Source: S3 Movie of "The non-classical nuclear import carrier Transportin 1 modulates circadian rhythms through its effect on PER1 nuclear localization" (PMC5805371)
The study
The authors work with cultured human U-2 OS osteosarcoma cells and test what nuclear transport carriers, including the import carrier Transportin 1 (TNPO1), do in the circadian clock, and whether oxidative stress matters for the transport of the clock proteins PER1 and PER2.

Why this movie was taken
It is one of a set of FRAP (fluorescence recovery after photobleaching) recordings comparing control and Tnpo1-knockdown cells, with or without hydrogen peroxide. Here the cells carry a non-silencing control shRNA and are treated with H2O2 (200 µM, normally for 30 min before imaging). They express mouse PER1 fused to the fluorescent protein Venus (green), which reports where PER1 is. Nuclear fluorescence of selected cells is bleached, then live confocal images are taken about every 2.5 min at 37°C. Single panel; the first frame is labelled "prebleach" and the last "t = 58 min". No scale bar is shown.

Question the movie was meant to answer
How does PER1-Venus fluorescence in the nuclei behave over time after bleaching in H2O2-treated control cells?

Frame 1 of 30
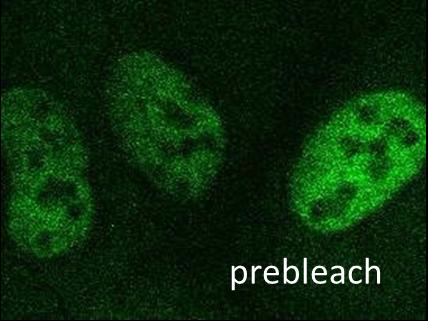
PER1 is a repressor of the circadian clock: it is made in the cytoplasm and must enter the nucleus to help CRY proteins inhibit CLOCK-BMAL1. It is too large, particularly when fused to Venus, to diffuse freely through nuclear pores, so carriers such as importins, and possibly TNPO1, have to bring it in while exportins such as CRM1 take it out. Its steady-state location therefore reflects the balance of import, export, retention, synthesis and degradation.

In these peroxide-treated control U-2 OS cells, that balance lies strongly toward the nucleus. PER1-Venus fills three nuclei, while the cytoplasm is only faint. It is easiest to see around the brightest nucleus, where it reaches roughly one-eighth of the nuclear level above the dark gap between cells, and part of that may be autofluorescence. The cytoplasmic pool is therefore dilute, though the larger volume of the cytoplasm means it need not be negligible. Within each nucleus PER1 spreads through the nucleoplasm but is scarce in several rounded or irregular areas, most likely nucleoli. One nucleus holds clearly more PER1-Venus than the other two, probably because expression differs between cells.

This steady distribution cannot show how fast PER1 moves. Bleaching the nuclear Venus will remove its signal without removing the protein, so any later nuclear fluorescence must come mainly from unbleached molecules imported from the cytoplasm, or from newly made and matured PER1-Venus. An unbleached neighbour would show whether signal drifts or fades independently.

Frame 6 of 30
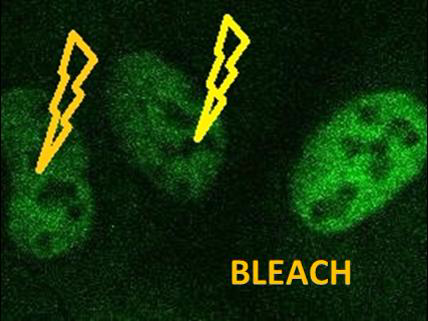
The two dimmer nuclei are marked as the bleach targets, but their PER1-Venus has not yet lost any fluorescence. Away from the bolts both are as bright as before bleaching and show the same fine grain, so this is the prebleach image with marks drawn on it and says nothing yet about bleach depth. The third, brightest nucleus is not marked, so it can serve as the internal reference.

Intense light destroys the Venus chromophore, so the coming loss of signal will not mean that PER1 has been degraded or exported. The bleached molecules should mostly stay in the nucleus and can probably still take part in transport and binding, but can no longer be seen. Both marked nuclei keep their outlines and PER1-poor, probably nucleolar areas.

Recovery has to be measured from the first true postbleach image, because incompletely bleached Venus would otherwise look like import.

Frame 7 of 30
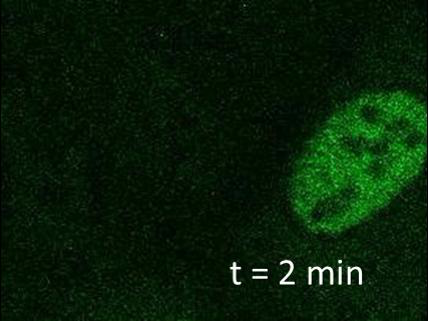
Bleaching has destroyed nearly all the visible PER1-Venus in the two targeted nuclei. By the 2 min label roughly a tenth of their prebleach contrast is left, so they barely differ from their surroundings, and their outlines and PER1-poor areas are hard to trace by eye. The unbleached nucleus keeps a strong signal, but it and the rest of the field are also about 15% dimmer than before. A small general loss, from stray light, focus or detection, therefore accompanies the bleach, but the large loss is confined to the targets and is not a peroxide-driven loss of PER1. This image gives a usable, low starting point for recovery.

Import has not visibly refilled either nucleus by this time. That does not show that import is blocked: two minutes is short, and the cytoplasm held only dilute PER1-Venus to begin with. The beam, passing through cytoplasm above and below each nucleus, may have bleached some of that pool too. Any return of signal will therefore probably depend on the surviving cytoplasmic pool and on newly made PER1-Venus, so slow recovery could reflect limited supply as well as slow transport.

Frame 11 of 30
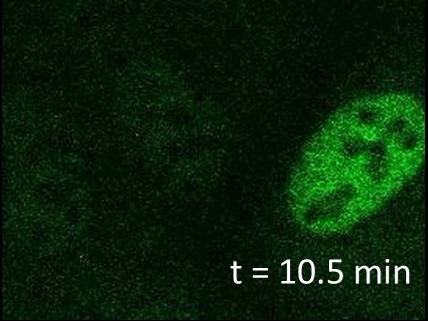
PER1-Venus is beginning to reappear in the two bleached nuclei, but only slightly. Around 5.5 to 8 min their outlines emerge weakly from the background, and by 10.5 min both show a faint nucleoplasmic haze with darker, probably nucleolar, patches. Their contrast has about doubled since 2 min, from roughly a tenth to a fifth of the prebleach level, with most of the gain made by 8 min. The returning signal has PER1's normal nuclear distribution, as expected if carriers deliver unbleached molecules that then spread through the nucleoplasm.

The surrounding cytoplasm shows no build-up of PER1-Venus, so there is no sign of a large pool waiting at the nuclear envelope. Limited supply probably contributes to the slow return, although slow import could too.

The unbleached nucleus also brightens by about 15% over these minutes, so a general change in focus or detection explains a small part of the gain but not the doubling. Fluorescent proteins including GFP and YFP can also return from a reversible dark state without any transport (PMC4169462), and that could contribute in these first minutes.

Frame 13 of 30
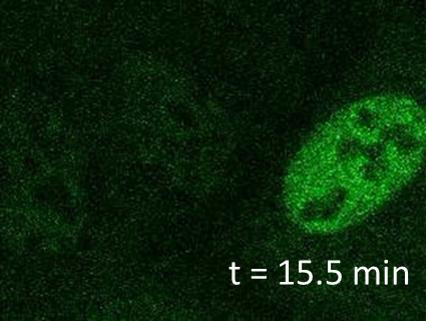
PER1-Venus remains scarce in both bleached nuclei, with no clear gain between 10.5 and 15.5 min. A faint nucleoplasmic haze still surrounds their dark, probably nucleolar, patches. These patches and parts of the nuclear edges are somewhat easier to trace at 13 and 15.5 min, but the haze itself is hardly brighter, so this is not firm evidence of more import.

This near-standstill has two main readings: import may be slow under peroxide, or the little unbleached cytoplasmic PER1-Venus may have entered already. In the second case even efficient carriers would give a low plateau, because PER1 shuttling out of a bleached nucleus and back stays dark. Further recovery would then need newly made protein, and peroxide stress is known to reduce translation in many cells.

The unbleached nucleus retains strong PER1-Venus, so general loss of the protein does not explain the weak recovery. Its nucleolar gaps change shape slightly, probably through small nuclear movement or a focus shift.

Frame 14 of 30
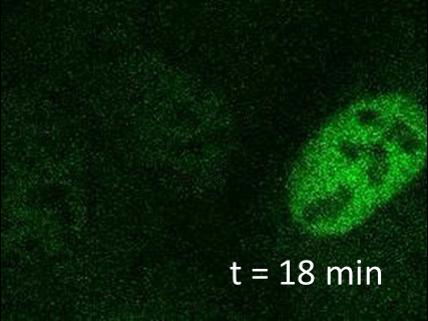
PER1-Venus in the two bleached nuclei has hardly changed from 15.5 to 18 min. The nucleus in the middle is a little easier to separate from its surroundings and the outer one keeps its faint haze, but the unbleached reference nucleus also looks slightly brighter, so this small difference cannot be credited to import. Net delivery of fluorescent PER1 over these 2.5 min is therefore too small to detect, whether carriers work slowly under peroxide or little unbleached protein remains to be carried.

In the reference nucleus, two neighbouring PER1-poor areas now look like one elongated gap, and the large gap at its lower end is broader and less dark. Human nucleoli can fuse, but several gaps changing together more likely means that the nucleus tilted or the focal plane moved, cutting the nucleoli at another level. PER1 remains strongly nuclear there, with no visible build-up in the cytoplasm.

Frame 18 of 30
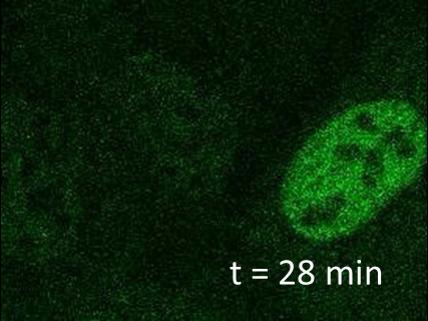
PER1-Venus still does not build up measurably in the two bleached nuclei between 18 and 28 min. Both keep only a faint haze around dark, probably nucleolar, patches, and their visibility wavers without a steady rise. Ten minutes is long compared with a single pore crossing, which in other systems takes milliseconds, so the limit probably lies before that step: in carrier binding under peroxide, in retention outside the nucleus, or simply in the supply of unbleached PER1. The cytoplasm shows no growing pool, which gives no support to newly made protein piling up at a blocked entrance.

The reference nucleus still holds abundant PER1-Venus but looks slightly dimmer than at 18 min. Repeated imaging, focus or modest PER1 turnover could explain this, and any such loss could hide a very small import gain. Its elongated gap again resolves into two parts, favouring a changed optical section over the nucleolar fusion considered earlier.

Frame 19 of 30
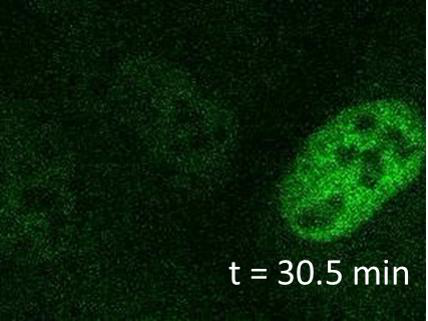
PER1-Venus still returns too slowly to register as a clear gain between 28 and 30.5 min. The middle bleached nucleus is easier to recognise, with its rim and dark, probably nucleolar, patches standing out. However, its nucleoplasm is hardly brighter; the surroundings look darker, and the reference nucleus also looks slightly brighter. A sharper optical section would explain all three without extra import. The outer bleached nucleus keeps its weak haze.

The reference nucleus regains the brightness it seemed to lose by 28 min, so focus or detection noise now explains that dip better than the PER1 turnover or imaging fade I suggested. Its lower PER1-poor area is again outlined differently, which fits a shifted section better than nucleolar remodelling.

Half an hour after bleaching, the visible nuclear pool has therefore barely been rebuilt, but slow import under peroxide and a scarce supply of unbleached PER1 remain equally possible.

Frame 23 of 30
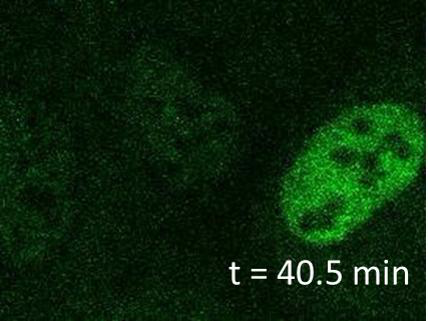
PER1-Venus now seems to be returning very slowly to the middle bleached nucleus. The better definition it gained at 30.5 min has lasted to 40.5 min, with contrast near 28% of the prebleach level, against about 22% between 18 and 28 min. A passing improvement in focus would not last this long, and the reference nucleus brightened by only a few percent, so a small real delivery of PER1 is the likelier reading, though a lasting shift of optical section could add to it. The outer nucleus gains less, close to the noise. In other systems Venus matures within minutes, so both slow import and newly made PER1-Venus could feed this rise. It remains small, so either little is being made under peroxide, or what is made enters slowly.

The reference nucleus adds a useful constraint. If peroxide had stopped import while export continued, PER1-Venus should drain into that cell's cytoplasm, yet the nucleus stays bright and its faint cytoplasmic signal stays level. Import therefore still balances export there, or PER1 is held in the nucleus by slow export or binding. CRY proteins are candidates, since they retain the related PER2 in the nuclei of mouse clock neurons (PMC8795536). The probable nucleoli again join and separate in outline, consistent with a shifting optical section.

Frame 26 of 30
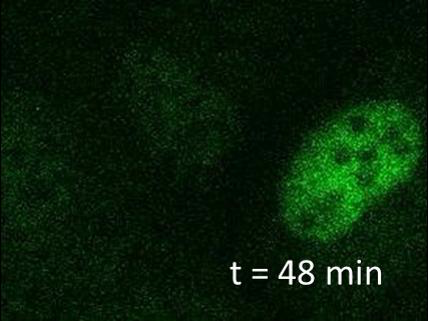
PER1-Venus still does not rebuild in the bleached nuclei between 40.5 and 48 min. The middle nucleus shows a dark, probably nucleolar, patch more clearly at 43 and 45.5 min, but loses that definition by 48 min without its haze having brightened.

The reference nucleus keeps its PER1 supply, but at 48 min its edge softens and its large lower PER1-poor area suddenly becomes shallow. PER1 could in principle enter nucleoli under stress, but the simultaneous blurring makes a shifted optical section more likely, so the dimness of the bleached nuclei at 48 min should not be read as PER1 loss.

These cells carry control shRNA and should still have TNPO1, so normal carrier levels alone do not guarantee visible recovery under peroxide. Whether TNPO1 or peroxide sets this low plateau can only be judged against the knockdown and untreated recordings.

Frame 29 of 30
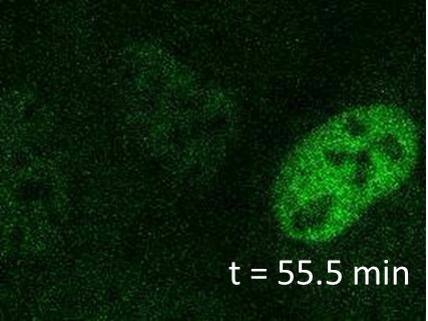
PER1-Venus still does not refill the bleached nuclei between 48 and 55.5 min. Parts of their rims and dark, probably nucleolar, patches become easier to see, in the outer nucleus at 53 min and in the middle one at 55.5 min, but the haze around them shows no steady rise.

In the reference nucleus, the large PER1-poor area is dark and sharply bounded again by 50.5 min and stays so. PER1 therefore probably did not enter that nucleolus at 48 min, and the focus shift suggested earlier fits better. PER1 remains abundant there without visible build-up in the cytoplasm.

That near-constant level suggests that losses from the reference nucleus are small or replaced. If PER1 turns over across hours, as reported in other cells, new synthesis in under an hour would replace only a modest fraction, which would be faint in these initially dimmer nuclei. Limited supply thus remains a serious alternative to slow import under peroxide.

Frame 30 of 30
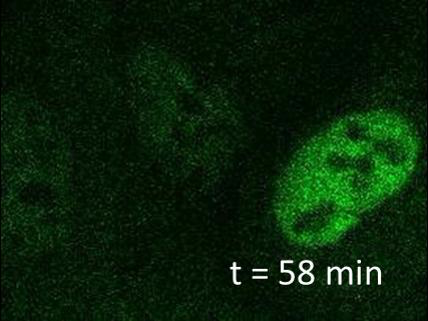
PER1-Venus ends the recording without refilling the bleached nuclei. Between 55.5 and 58 min the haze in both changes by no more than the usual fluctuation, although one dark, probably nucleolar, patch in the outer nucleus stands out better. Over the last 8 min the middle nucleus has averaged about 29% and the outer one about 24% of the prebleach contrast, of which roughly a tenth had survived the bleach. About half the net return came by 10 min in the middle nucleus, which then kept gaining slowly, whereas most of it came early in the outer one, which stayed almost level.

The reference nucleus still holds abundant PER1-Venus, with only its faint cytoplasmic signal around it. Its large lower PER1-poor area is narrower and the central ones nearly join, probably because the nucleus has tilted or shifted again. One side of this nucleus is now indented, so its shape is changing too.

An early return that slows fits a scarce unbleached pool being used up or Venus leaving a dark state. A further slow rise in one nucleus fits continuing import or new synthesis at a low rate, so neither slow import nor limited supply is excluded. Comparison with untreated cells is needed to attribute the weak recovery to peroxide.

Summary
PER1, a repressor of the circadian clock, needs carriers to enter the nucleus, and export, binding, synthesis and degradation also set its level there. In these peroxide-treated control cells, PER1-Venus began strongly nuclear, with a faint cytoplasmic signal, and was scarce in probable nucleoli. Bleaching removed about nine-tenths of the nuclear contrast from two nuclei by the 2 min label, while a brighter unbleached neighbour served as reference and lost only about 15%, as did the field in general. A faint nucleoplasmic haze returned, bringing both nuclei to about a fifth of their prebleach contrast by 8 to 10.5 min. Between 10.5 and 28 min there was no clear gain. From about 30 min the middle nucleus stood slightly higher and averaged about 29% over the last 8 min, while the outer one stayed near 24%. The reference nucleus stayed bright, with no cytoplasmic build-up, so general loss of PER1 does not explain the weak return. Slow import, a scarce unbleached pool and little new synthesis all remain possible.

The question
PER1-Venus recovers only weakly in the bleached nuclei: after almost an hour they hold about a quarter of their prebleach contrast, of which a tenth was never bleached. These are displayed intensities from two nuclei, so they give the size of the effect rather than a transport rate. Compare frame 1 (prebleach) with frame 7 (2 min), frame 11 (10.5 min), frames 18 and 23 (28 and 40.5 min) and frame 30 (58 min). Frame 6 is the prebleach image with marks added.
The companion recordings put this in context. In the untreated control (S1 Movie), the bleached nucleus regained roughly 60% of its excess over cytoplasm by 58 min, against roughly 20% here. The early gain was similar, but the untreated nucleus kept rising. The knockdown nuclei, with or without peroxide, regained roughly 10 to 25%. This fits weaker PER1 recovery under peroxide. However, each recording shows only one or two bleached nuclei, and the untreated cell also had a brighter cytoplasm and so a larger supply. Impaired import is therefore plausible but not proven by these movies.

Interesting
1. PER1 stays nuclear in the reference cell with only a faint, level cytoplasmic signal. It may be retained by binding or slow export, or import and export may balance. CRY proteins retain the related PER2 in the nuclei of mouse clock neurons (PMC8795536). The pattern is clear, the cause is not. Photoconverting nuclear PER1, with or without CRM1 inhibition or CRY depletion, would measure its exit, and cycloheximide would test the contribution of synthesis.

2. PER1 remains scarce in rounded nuclear areas for the whole hour of peroxide. Nucleoli may lack PER1 binding partners or exclude it. I am confident of the exclusion and fairly confident of the identity. A nucleolar marker, with Venus alone as control, would test both.

3. The nuclei shift relative to one another: the centres of the two bleached nuclei end about a quarter farther apart, while the middle and reference nuclei end closer, and the reference nucleus becomes indented on one side. Stage drift alone cannot explain this, so the cells may be migrating or changing shape under peroxide. I am confident of the movement but not the cause. Tracking nuclei and cell edges with and without peroxide would test it.

